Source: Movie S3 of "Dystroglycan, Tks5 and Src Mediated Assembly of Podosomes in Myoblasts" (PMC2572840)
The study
The authors examine adhesion structures in cultured mouse myoblasts (H-2Kb-tsA58 line, "H2k") and the roles of the adhesion receptor dystroglycan, the adaptor protein Tks5 and the kinase Src in them. They use fixed-cell staining, protein-binding assays and live imaging.

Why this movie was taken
It is one of three live recordings of actin in stimulated myoblasts, to complement the fixed-cell images. The cells transiently express GFP-tagged actin (shown in grey; brighter means more actin or a thicker region of cell) and are treated with the phorbol ester PDBu, which activates PKC and, downstream, Src. No dystroglycan or Tks5 marker is shown. Single panel, widefield fluorescence, 63x objective. Frames were taken every 30 s; the file has 135 frames but only about 35 distinct ones, so probably about 17 min in all. No clock is printed, and the time of PDBu addition relative to the first frame is not stated. Scale bar labelled 15, presumably µm.

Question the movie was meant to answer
How is actin organised in a PDBu-treated myoblast, and where and how does this change over time?

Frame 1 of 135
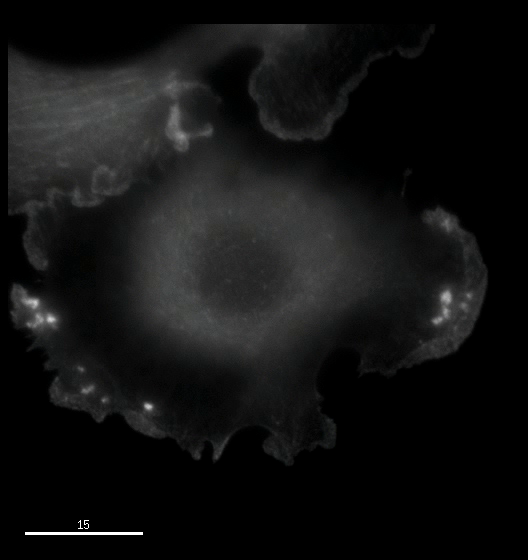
This myoblast is crawling on its substrate with an actin cortex that is being remodelled by PKC signalling. In such cells, Arp2/3-branched actin normally pushes out lamellipodia, while contractile stress fibres pull on focal adhesions. In other cells, phorbol esters acting through PKC and Src dissolve many stress fibres and promote podosomes: short-lived, actin-cored adhesions that need the Src substrate Tks5 and can degrade matrix. GFP-actin lets us ask where such structures arise and how long they last, though it cannot show dystroglycan or Tks5.

The central cell already looks stimulated. It has almost no stress fibres, whereas the neighbour beside it keeps parallel bundles along with a ruffled margin. Its actin is concentrated at the periphery, in separate lamellipodial lobes joined by thin, concave, apparently non-protruding edges. Dense actin foci, about 1 µm across and partly fused into clusters, sit within or a few micrometres behind the lobes on opposite sides of the cell. The haze around the nucleus is probably unfocused actin in the thick cell body.

The foci are probably podosomes, since they are compact and not drawn out along fibres like focal adhesions. Membrane folds could also look bright, so their turnover will be the test.

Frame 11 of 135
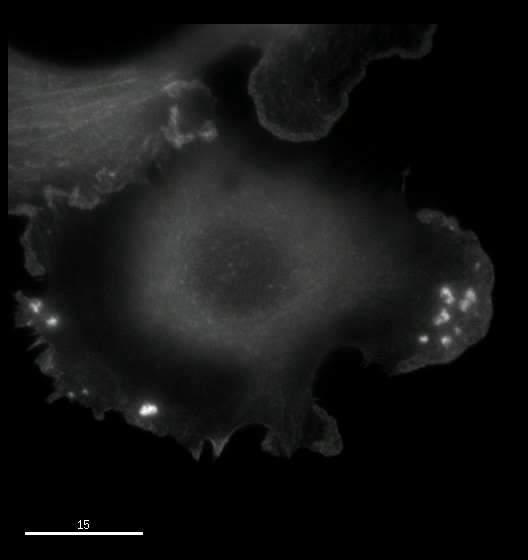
The myoblast is building and dismantling its actin foci within about a minute or so, at different rates in different parts of the margin. In the broad lobe, two or three clumped foci become about half a dozen separate ones. The original pair stays nearly in place while the lobe's edge advances roughly 1 µm, and new foci appear beside it and toward the flank. Near the lower margin, one focus becomes a doublet and then a larger, brighter cluster, so foci probably multiply by local nucleation or splitting rather than by sliding together.

On the opposite side, the lobes shrink back to a spiky edge while several of their foci fade or vanish. Protrusion does not strictly dictate assembly, though, because the growing lower cluster sits behind a thin, faint lamella.

Fast turnover at nearly fixed sites favours podosomes over membrane folds. Src acting through Tks5 to drive Arp2/3 nucleation is a plausible cause, but actin alone cannot show it. The neighbour keeps its stress fibres and merely ruffles, without comparable foci.

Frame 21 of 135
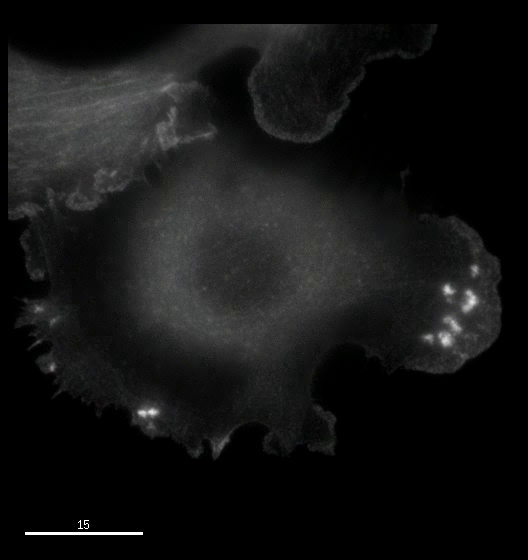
The myoblast keeps its podosome-like foci going in the advancing lobe while taking most of them apart on the opposite, spiky margin. Over roughly a minute, the broad lobe's edge moves out about another 1 µm, but its main foci stay nearly in place, so the gap to the edge widens. This suggests they are anchored to the substrate rather than carried by the lamellipodium.

Within the group, actin is still being redistributed. A faint spot near the flank, about 3 µm behind the edge, matures into a bright focus, one focus enlarges and its inner neighbour dims. A middle clump loses actin on its inner side and gains it toward the edge, probably by new assembly beside old cores.

On the opposite margin, two foci fade to remnants and two tiny ones vanish, yet a new one appears in a small lobe. The lower cluster, which had been growing, thins into a doublet, so even bright clusters lose actin quickly. The neighbour only rearranges its ruffles.

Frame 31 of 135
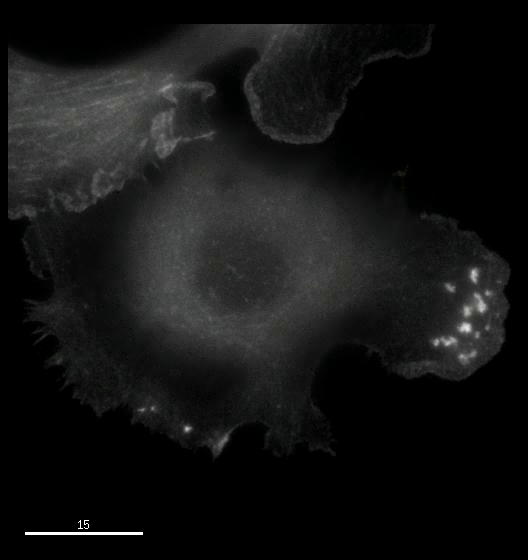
The myoblast now moves its podosome-like group forward by building new foci on the edge side and dismantling old ones behind. In about a minute the broad lobe's edge advances roughly another 1 µm, and about six foci become ten or so. A new doublet forms in the lower front of the lobe and several tiny spots appear between the group and the edge, while the innermost focus shrinks. The middle clump continues its shift edgeward, and the largest cluster brightens, then separates into two, so splitting may add to local nucleation. The group is thus catching up with the lamellipodium it had lagged behind, probably because fresh adhesion and branched actin favour new cores there.

The opposite margin loses its remaining foci and retracts by about 1 µm, keeping its spikes, so the cell becomes more polarised. The lower doublet fades to two specks, yet a compact new focus appears about 5 µm along the same margin. That edge can therefore still nucleate foci, though it does not hold them for long.

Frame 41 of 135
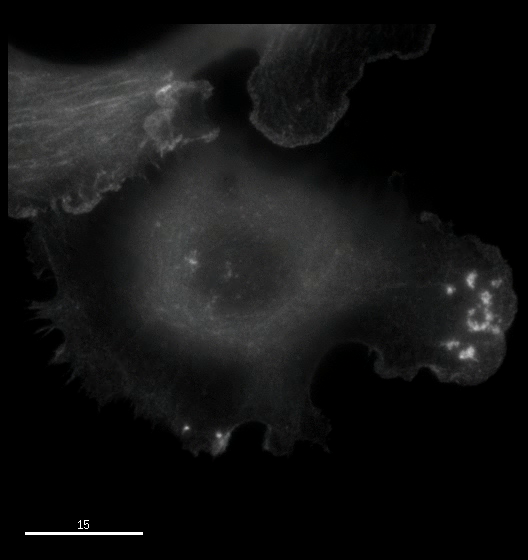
The myoblast is now joining separate podosome-like foci into a rosette. In the middle of the broad lobe, actin first bridges neighbouring clumps into an arc open toward the edge. Within about a minute, actin fills the gap, leaving a nearly closed ring about 3 µm across with a dim centre. In Src-transformed cells and osteoclasts, such rings form as new cores assemble beside old ones that dissolve; something similar is probable here, though a matrix-degrading role cannot be seen.

Turnover stays biased forward: the lower front doublet grows into a bright clump while the clump behind it shrinks, and a small focus near the edge strengthens. The edge advances about 1 µm but becomes notched beside the ring.

On the lower margin the two specks vanish and the compact focus shrinks, while a new one appears at a nearby actin-rich tip. Faint patches also appear around the nucleus; they could be ventral foci or dorsal folds.

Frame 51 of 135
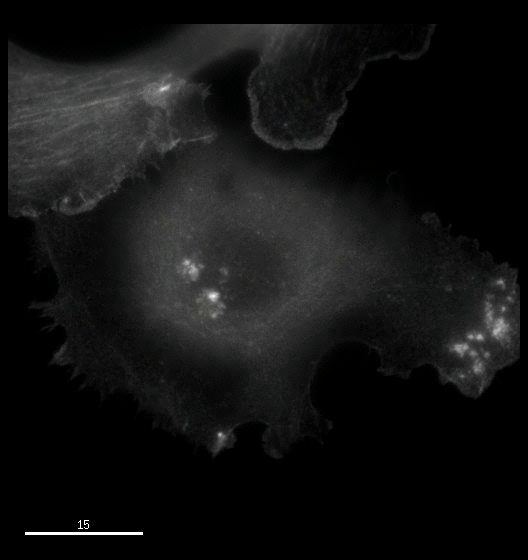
The myoblast breaks up its new rosette and opens a second site of podosome-like assembly beneath or beside the nucleus. Within about half a minute the ring in the broad lobe is replaced by a dense clump on its front side and smaller separate foci behind. It was thus a passing arrangement, unlike the rosettes of Src-transformed fibroblasts, which last for hours (PMC5765046). The two rearmost foci shrink to a trace or nothing while many small ones crowd toward the front, continuing the forward-biased turnover. The lobe itself extends until its front passes out of the imaged field, so the gap between foci and edge can no longer be judged there. Its lower corner also advances, but its upper flank, now nearly without foci, pulls back.

At the nuclear border, two of the faint patches grow within about a minute into bright clusters about 3 µm wide, each made of small, sharp foci. They are in focus together with the lobe's foci, which favours ventral podosomes over dorsal folds. PKC–Src signalling can therefore probably trigger assembly far from any protruding edge. On the lower margin, the compact focus disappears but the actin-rich tip persists.

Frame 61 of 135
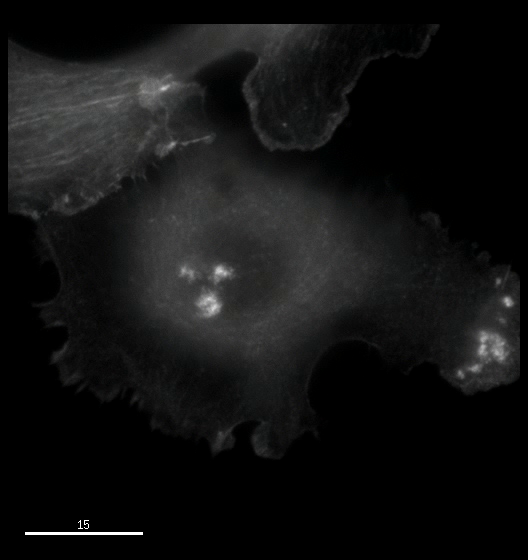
The myoblast is gathering its podosome-like foci into compact clusters at both sites, and each cluster runs its own cycle of assembly and loss. In the broad lobe, scattered foci first link into short bars. Within about a minute, most form a mottled clump about 4 µm across with small dim gaps, resembling the earlier rosette. Foci toward the upper flank thin out to a few as that flank keeps retracting, leaving small tags of membrane.

Beside the nucleus, the lower cluster briefly takes on a ring shape and then fills in. The upper cluster shrinks while a faint spot about 4 µm away grows bright. Such opposite behaviour between close neighbours argues against a cell-wide rise or fall in PKC activity as the sole control; local Src–Tks5 scaffolding or competition for actin regulators is possible, but neither is visible here.

The lower margin's actin-rich tip loses its bright core, while the small lobe beside it spreads and gains actin without forming a focus, so protrusion alone is not enough.

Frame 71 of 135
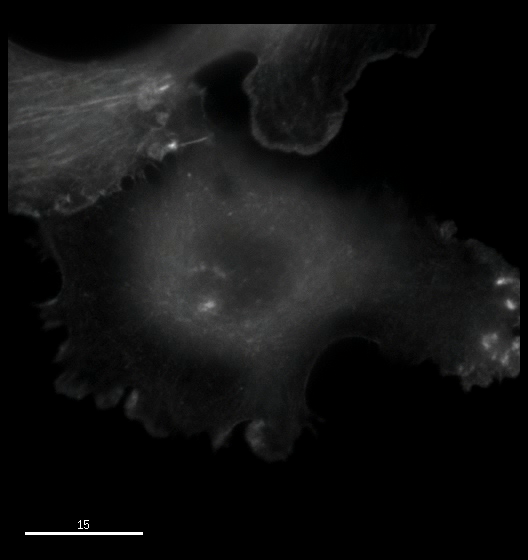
The myoblast is now dismantling most of its podosome-like actin at both sites while strengthening one focus on the lobe's upper flank. Beside the nucleus, all three clusters dim together. Within about a minute, the upper two become a faint, broken arc and the lower one shrinks to a bright remnant, so about 70% of the excess actin there is gone. Nearby lobe foci and the neighbour's stress fibres remain just as distinct, so net actin disassembly is a likelier cause than a focus change.

In the broad lobe, the mottled clump first loses actin on its lower side, then breaks into a small rear cluster and separate foci farther forward. The lobe's front lies outside the imaged field, so foci nearer the true edge could be missed. Meanwhile the upper-flank focus strengthens into a short bar as that flank, previously retracting, spreads a thin lamella. The lower corner becomes jagged and pulls back slightly.

The shared decline allows for some cell-wide influence, perhaps weaker signalling or actin supply, but the strengthening flank focus shows that local control persists. On the opposite margin, spikes broaden into small actin-rich lobes without clear podosome clusters.

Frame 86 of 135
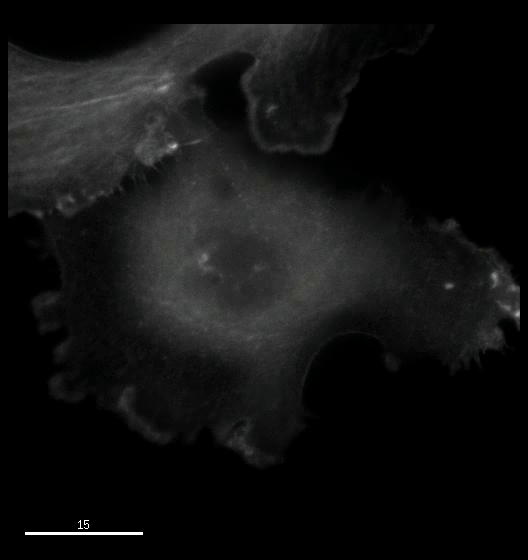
The myoblast is shifting podosome-like assembly to new sites instead of continuing the general decline. Over about a minute and a half, the broad lobe's lower cluster dissolves completely, and that corner retracts behind a deepening notch, leaving spikes and diffuse ruffles. The upper-flank bar meanwhile grows into a clump, curls into a small arc and then dims without disappearing. A focus has persisted there for about four minutes, so it is being remodelled rather than lost. Part of the lobe's front is still outside the field.

A compact new focus then appears about 6 µm behind this group within roughly 30 s. Nothing comparable was there just before, so it probably nucleated locally, and the forward bias is a tendency, not a rule. It lies within about 0.5 µm of the spot where the lobe's innermost focus was lost about three minutes earlier. The site may have stayed primed, though one coincidence could be chance.

Beside the nucleus, the lower remnant disappears while the upper arc brightens again and a faint focus forms within the nuclear outline, probably beneath it. This modest recovery weakens the case for a lasting cell-wide fall in signalling or actin supply.

On the opposite margin, small lobes extend without forming clear foci. One neighbour gains a bright patch behind its lamellipodium, so focus formation may not be confined to the central cell.

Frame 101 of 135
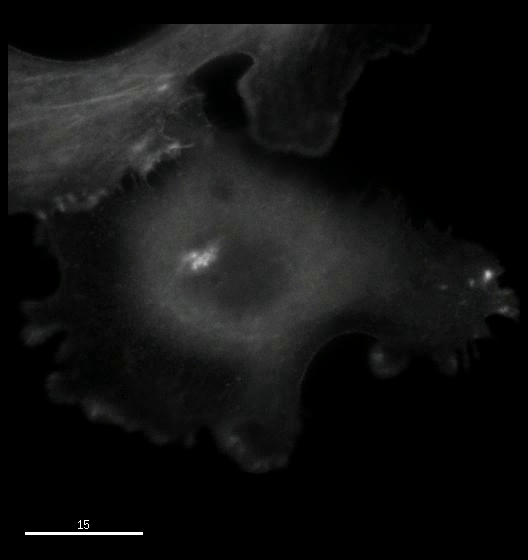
The myoblast is rebuilding podosome-like actin mainly beside the nucleus while the broad lobe loses ground. Over roughly a minute and a half the faint perinuclear arc fills into a dense cluster of small foci about 6 µm long, its brightest state since the earlier collapse, while the faint focus within the nuclear outline vanishes. The old site apparently stays competent for assembly after its actin is lost, perhaps because adhesion or scaffold proteins persist there, though none is labelled.

In the lobe, the flank arc condenses into one bright focus even as the edge in front of it retracts by about 2 µm, so a focus can strengthen without protrusion. The rear focus brightens briefly, then fades almost completely; a small one appears between the two, then weakens. Simultaneous growth and loss again favours local control.

New lobes swell from the previously quiet concave edge and lengthen on the opposite margin, mostly without compact foci. The neighbour's bright patch disappears within about a minute, leaving its identity uncertain.

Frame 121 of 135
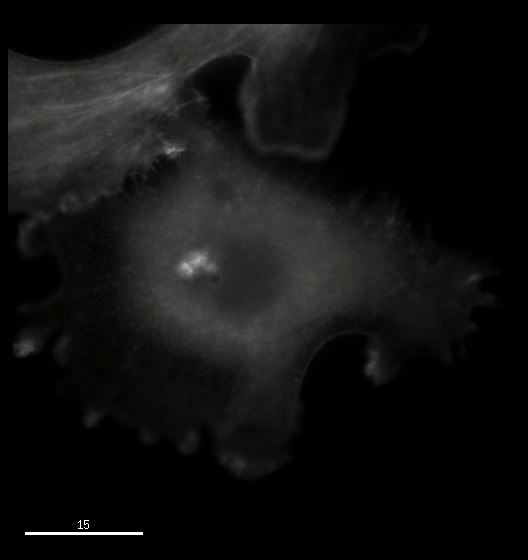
The myoblast has now emptied its former leading lobe of nearly all podosome-like foci and keeps them almost only beside the nucleus. Over roughly two minutes, the bright flank focus shrinks to a faint streak, its smaller companions vanish, and the lobe's edge pulls back by about 3 µm into spikes. As it fades, the flank focus slides about 2 µm inward with the retracting edge, whereas the lobe's foci stayed nearly in place while it advanced. It has probably lost its hold on the substrate, or become a strained remnant pulled along by the cortex. Softer focus may hide tiny foci, but the retraction is real. The earlier strengthening of that focus therefore did not stabilise the edge.

The perinuclear cluster persists by remodelling: it separates into two parts, the part nearer the nucleus dims while the outer one condenses into a bright clump, and actin then spreads into a short arc. Local disassembly with new assembly alongside is probable, since these shapes change within about 30 s.

On the opposite margin, a lobe near the neighbour swells by 2–3 µm and others become separate actin-rich knobs, so protrusion is shifting away from the old front. These knobs probably hold branched lamellipodial actin rather than podosomes.

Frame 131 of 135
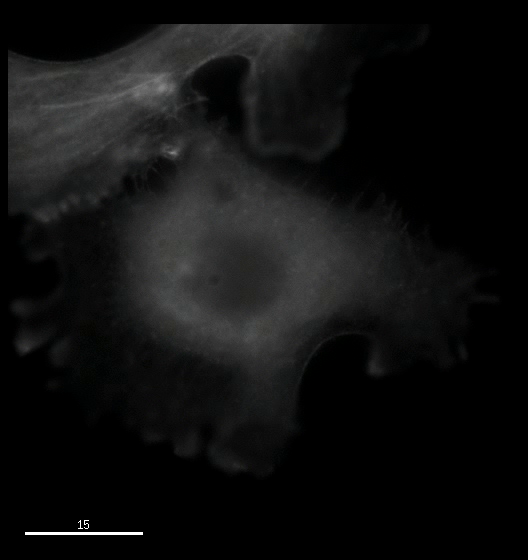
The myoblast has now dismantled its last strong podosome-like cluster, leaving almost no compact actin foci at either site. Over roughly a minute, the perinuclear arc first loses the part nearest the nucleus. Its outer clump then shrinks and dims to a faint spot, so loss spreads through the cluster rather than the cluster moving away. The view is blurred compared with the opening minutes, but no more than a minute ago, when the cluster was still bright, so blur alone cannot explain the fade. The cell-body haze is little changed, so actin has probably depolymerised into the diffuse pool rather than bleached. Small, dim foci could still be hidden.

The former leading lobe loses its last streak and keeps only spikes. On the opposite margin, several actin-rich knobs dim and one almost vanishes, while a finger-like lobe brightens, so protrusion continues without podosomes.

Both sites are now depleted together, which could reflect weaker Src signalling or insufficient actin nucleation. The perinuclear site recovered from an earlier collapse, however, so this loss need not be permanent.

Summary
The PDBu-treated myoblast builds actin into short-lived, podosome-like foci, probably by Arp2/3 nucleation downstream of PKC and Src, which this movie cannot show. The file holds 27 different images, so at 30 s each it spans about 13 min; times are counted from the first. At 0 min the foci sit behind lamellipodial lobes on opposite sides of a cell that has almost no stress fibres. By 3 min the broad lobe has advanced 3–5 µm and holds about ten foci, new ones forming ahead of old ones, while the opposite margin has lost nearly all of its own. At about 4 min, foci join into a ring about 3 µm wide that breaks up within 30 s. From 4 to 6 min, clusters form beside the nucleus. By about 7.5 min most actin at both sites has dispersed. The perinuclear site rebuilds between 8.5 and 10 min, while the lobe retracts and is empty by about 12.5 min. At 13 min no strong foci remain. The ventral surface is blurred by then, but no more than a minute earlier when the cluster was bright, so this loss is probably real too.

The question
The movie answers this partly. It clearly shows actin concentrated in compact foci, clusters and one brief ring, first behind lobes (frames 1–31), then in the lobe and beside the nucleus (frames 41–61). Foci change shape and brightness within 30–60 s, and sites stay occupied for less than a minute to about seven minutes, not far from the 1–5 min average reported for osteoclast podosomes (PMC3457939). Most change is local assembly and loss rather than sliding; the exception is the last flank focus, which moves about 2 µm inward with the retracting edge as it fades (frames 101–121). Frames 71–101 show collapse and regrowth beside the nucleus. From about 4.5 to 10 min part of the lobe's front lies outside the imaged field, so its reach and its foremost foci are unknown then. The movie does not show that PDBu causes this, because there is no pre-treatment period or untreated control. Actin alone cannot prove that the foci are podosomes, nor reveal dystroglycan, Tks5, Src activity or matrix degradation.

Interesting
1. Emptied sites can be refilled. The perinuclear site regrows after near-collapse (frames 61, 71, 101), and one lobe focus appears within about 0.5 µm of a spot emptied about three minutes before (frame 86). Scaffold or adhesion proteins may outlast the actin and keep a site competent. Regrowth is clear; the cause is a guess, and the single lobe case could be chance. Two-colour imaging of actin with Tks5 or dystroglycan would test it.

2. Foci and protrusion are only loosely linked. The lobe advances while gaining foci, but a focus strengthens beside a retracting edge (frame 101), and other lobes extend without foci. The two companion recordings of PDBu-treated cells also show fields of foci beside or under the nucleus, one of them appearing there after foci were already present at the margin, so assembly far from an edge is not peculiar to this cell. Podosomes and lamellipodia may compete for Arp2/3 or serve different roles. Tracking many cells, with Tks5 depletion or Arp2/3 inhibition, would test it.

3. A neighbour keeps its stress fibres throughout and forms no comparable clusters, although presumably it received the same drug. Differences in PKC–Src response, contractility or GFP-actin level could explain this. The difference is clear here; its generality is unknown. A Src activity reporter, imaged with actin before and after PDBu, would test it.

